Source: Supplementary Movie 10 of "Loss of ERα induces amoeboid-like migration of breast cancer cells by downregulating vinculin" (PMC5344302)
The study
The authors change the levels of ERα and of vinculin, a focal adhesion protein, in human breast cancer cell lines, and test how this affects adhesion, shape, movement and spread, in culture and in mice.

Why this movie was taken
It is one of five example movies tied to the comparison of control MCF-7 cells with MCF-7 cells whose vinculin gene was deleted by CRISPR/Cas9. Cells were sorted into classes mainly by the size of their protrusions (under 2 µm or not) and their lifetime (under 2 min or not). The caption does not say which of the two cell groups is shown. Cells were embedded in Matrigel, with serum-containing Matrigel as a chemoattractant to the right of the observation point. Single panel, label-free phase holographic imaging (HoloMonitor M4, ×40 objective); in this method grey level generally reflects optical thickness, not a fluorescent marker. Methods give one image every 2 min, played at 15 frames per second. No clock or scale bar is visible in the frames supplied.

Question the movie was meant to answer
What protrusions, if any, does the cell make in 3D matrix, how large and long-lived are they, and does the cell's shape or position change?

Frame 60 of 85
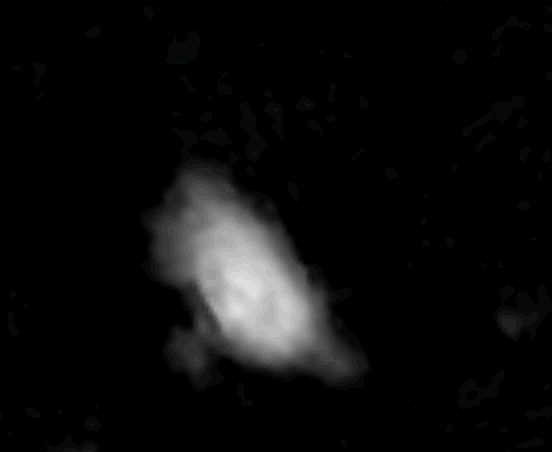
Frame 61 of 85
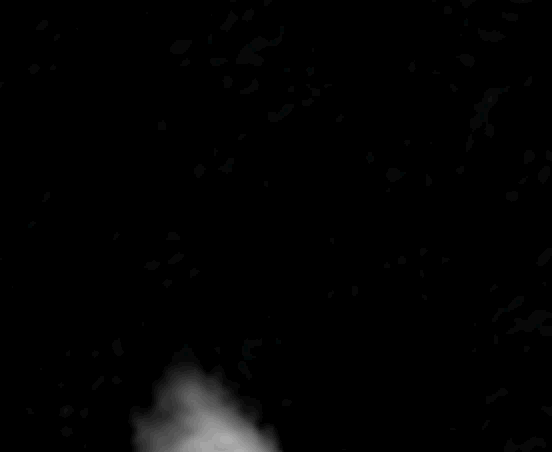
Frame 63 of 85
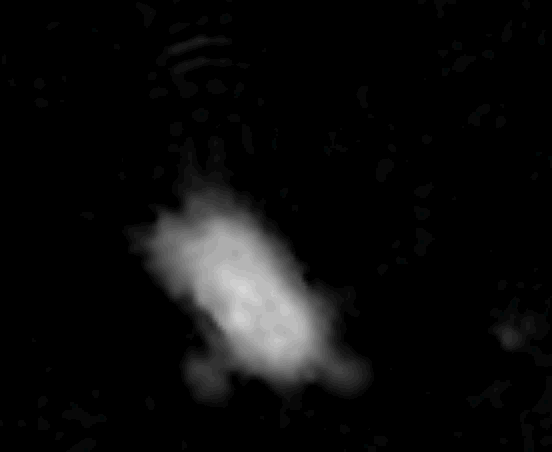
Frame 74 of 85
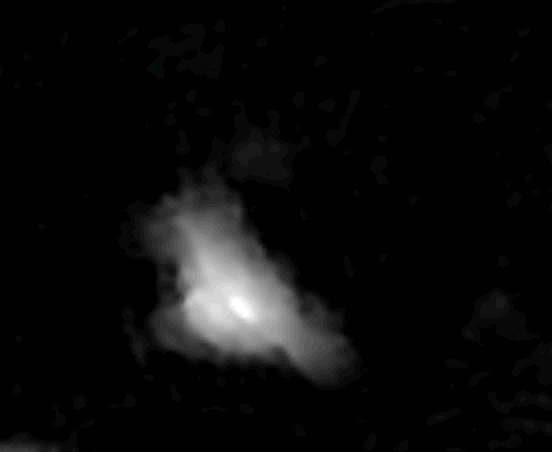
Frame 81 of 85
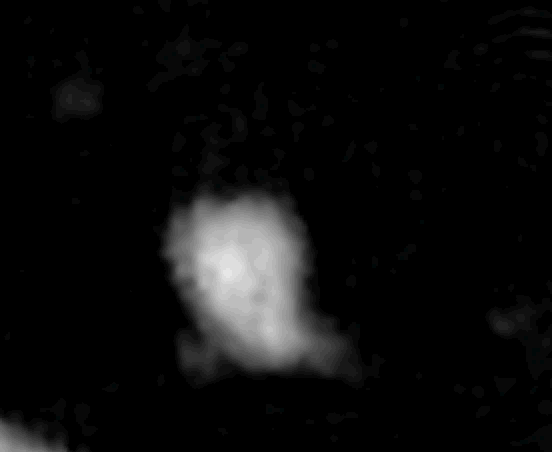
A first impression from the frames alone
Two protrusion tips stay pinned while the body reshapes and turns above them. Seen: from about frame 56 both tips keep nearly the same offset from the particle, by eye within about a tenth to a fifth of a cell width, in sharp frames. Over the same period the arm changes thickness, the opposite end repeatedly grows and retracts, and the body turns from diagonal (77) to more upright (80). Inference: the tips behave like anchors and the free end like a swinging arm, which argues somewhat against the earlier suggestion that the arms barely grip. Established: stable tips need not transmit much force, and passive trapping in gel pores would look similar. The body also moves little, so the contrast in mobility is modest.

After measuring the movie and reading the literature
One cell foot holds position, the other wanders
In the one cell of this movie, over about fifty minutes, one of two feet stays roughly in place while the other wanders about as much as the free end; neither is clearly stiller than the cell body, so the movie does not show that they are anchors.

The question is whether two feet of a breast cancer cell in Matrigel act as anchors while the body reshapes and turns above them. The decisive tests (adhesion markers, matrix displacement, cutting) cannot be run on this movie. The positional test that can be run holds for 1 of 2 feet, in 1 cell.

I registered frames on the small particle at right and followed both feet, the free end and the bright body core in 23 usable frames from 55 to 81, about 50 minutes if the stated interval holds. The serum-side arm holds its place: scatter 9.5 px, or 11.2 px by a template tracker, about 6-8% of the cell's 149 px width. The lobe scatters by 16-17 px, close to the free end at 17-19 px, and ranges over 35 by 45 px. This ranking by SD survives six outline thresholds. The vector joining the feet, which needs no particle, scatters by 18 px.

Anchors should also be stiller than the body. The core scatters by 8.3-8.5 px. The arm is slightly worse by SD (ratio 1.31, 95% range 1.05-1.61) and equal by median displacement. Much of the underside and right flank is as still.

The turn is real but is not a rigid swing. Between frames 77 and 80 the axis changes by about 23 degrees; the arm tip moves about 10 px and the free end about 47 px. The overlay shows loss at the upper left and gain at the upper right: remodelling of one end. The small arm motion, and the halving of tip scatter after frame 54, speak for a possible local hold on the arm. Adhesion and trapping in a pore would look the same.

In sampled frames of five other movies no pair of lasting feet was seen; only Movies 6 and 8 are fair comparisons, and their protrusions come and go in new directions. Outline similarity over 15 frames is 0.78 here and about 0.2 or less there, but it was already 0.80 in frames 17-39, and elongation inflates it.

The paper sorts this movie as 'unstable pseudopod' and counts classes (Fig. 7e); I found no tip tracking or anchoring measurement. Protrusion tips as holding points in 3D are discussed in PMC3857815. What remains is one steady arm in one cell used to illustrate unstable protrusions: low interest.

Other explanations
1. Adhesive anchoring of the arm tip alone (about 15%). For: low scatter and small swing in 55-81. Against: not stiller than the core; other stretches of edge as still; no marker or force readout.
2. Passive trapping of the arm in a gel pore or track (about 15%). For: the same evidence; established knowledge that amoeboid cells can hold by shape. Against: pores are invisible here. Cannot be separated from rival 1.
3. Both tips are true anchors as proposed (about 3%). Against: lobe scatter equals the free end at all six thresholds; arm-lobe vector SD 18 px.
4. Registration, focus or threshold effect as the whole explanation (about 2%). For: one faint particle is the only reference and could move; focus changes add tip scatter, so a stiller arm could be hidden. Against: template and centroid registration differ by about 1.5 px, threshold does not change the ranking of arm against lobe and free end by SD, and arm-lobe separation needs no particle.

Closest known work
PMC3857815 (opened, passages only) is the nearest paper opened: HT-1080 cells and fibroblasts in 3D synthetic matrix. Fibroblasts carry vinculin-rich features at protrusion tips; HT-1080 cells have diffuse vinculin, beta1-integrin at tips, and bleb-like bulges resembling insertion of pseudopodia into matrix gaps for traction ('chimneying'). Same: protrusion tips as possible holding points in 3D, by adhesion or by shape. Differs: cells, matrix and molecular markers. Left as new: only that one arm tip in one probably vinculin-deleted MCF-7 cell stays in place for about 50 min; a hold is not shown.
PMC4072770 (not opened, abstract): Arp2/3 inhibition gives amoeboid-like protrusions with poor adhesion assembly in MCF10A.
PMC7477226 (not opened, abstract): holographic microscopy of cells in 3D Matrigel.
PMC3033302 (Poincloux 2011, breast tumour cells in Matrigel): not available, a lead only.

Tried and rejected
The first extreme-point measure used directions that could jump between features, so boxed extremes, template tracking and a threshold sweep were added. One script returned no output and was rewritten as a check. Rejected: the feet are the stillest part of the outline (underside and right flank are as still); both feet form a fixed pair (vector SD 18 px). Softened: 'the arm is less still than the core' holds by SD ratio (1.31) but not by median displacement. Tip stability beginning at 56 was partly upheld: the arm settles at 54, but whole-outline persistence was already high in 17-39. Outline autocorrelation is confounded by elongation and is support only. Poincloux 2011 could not be opened.

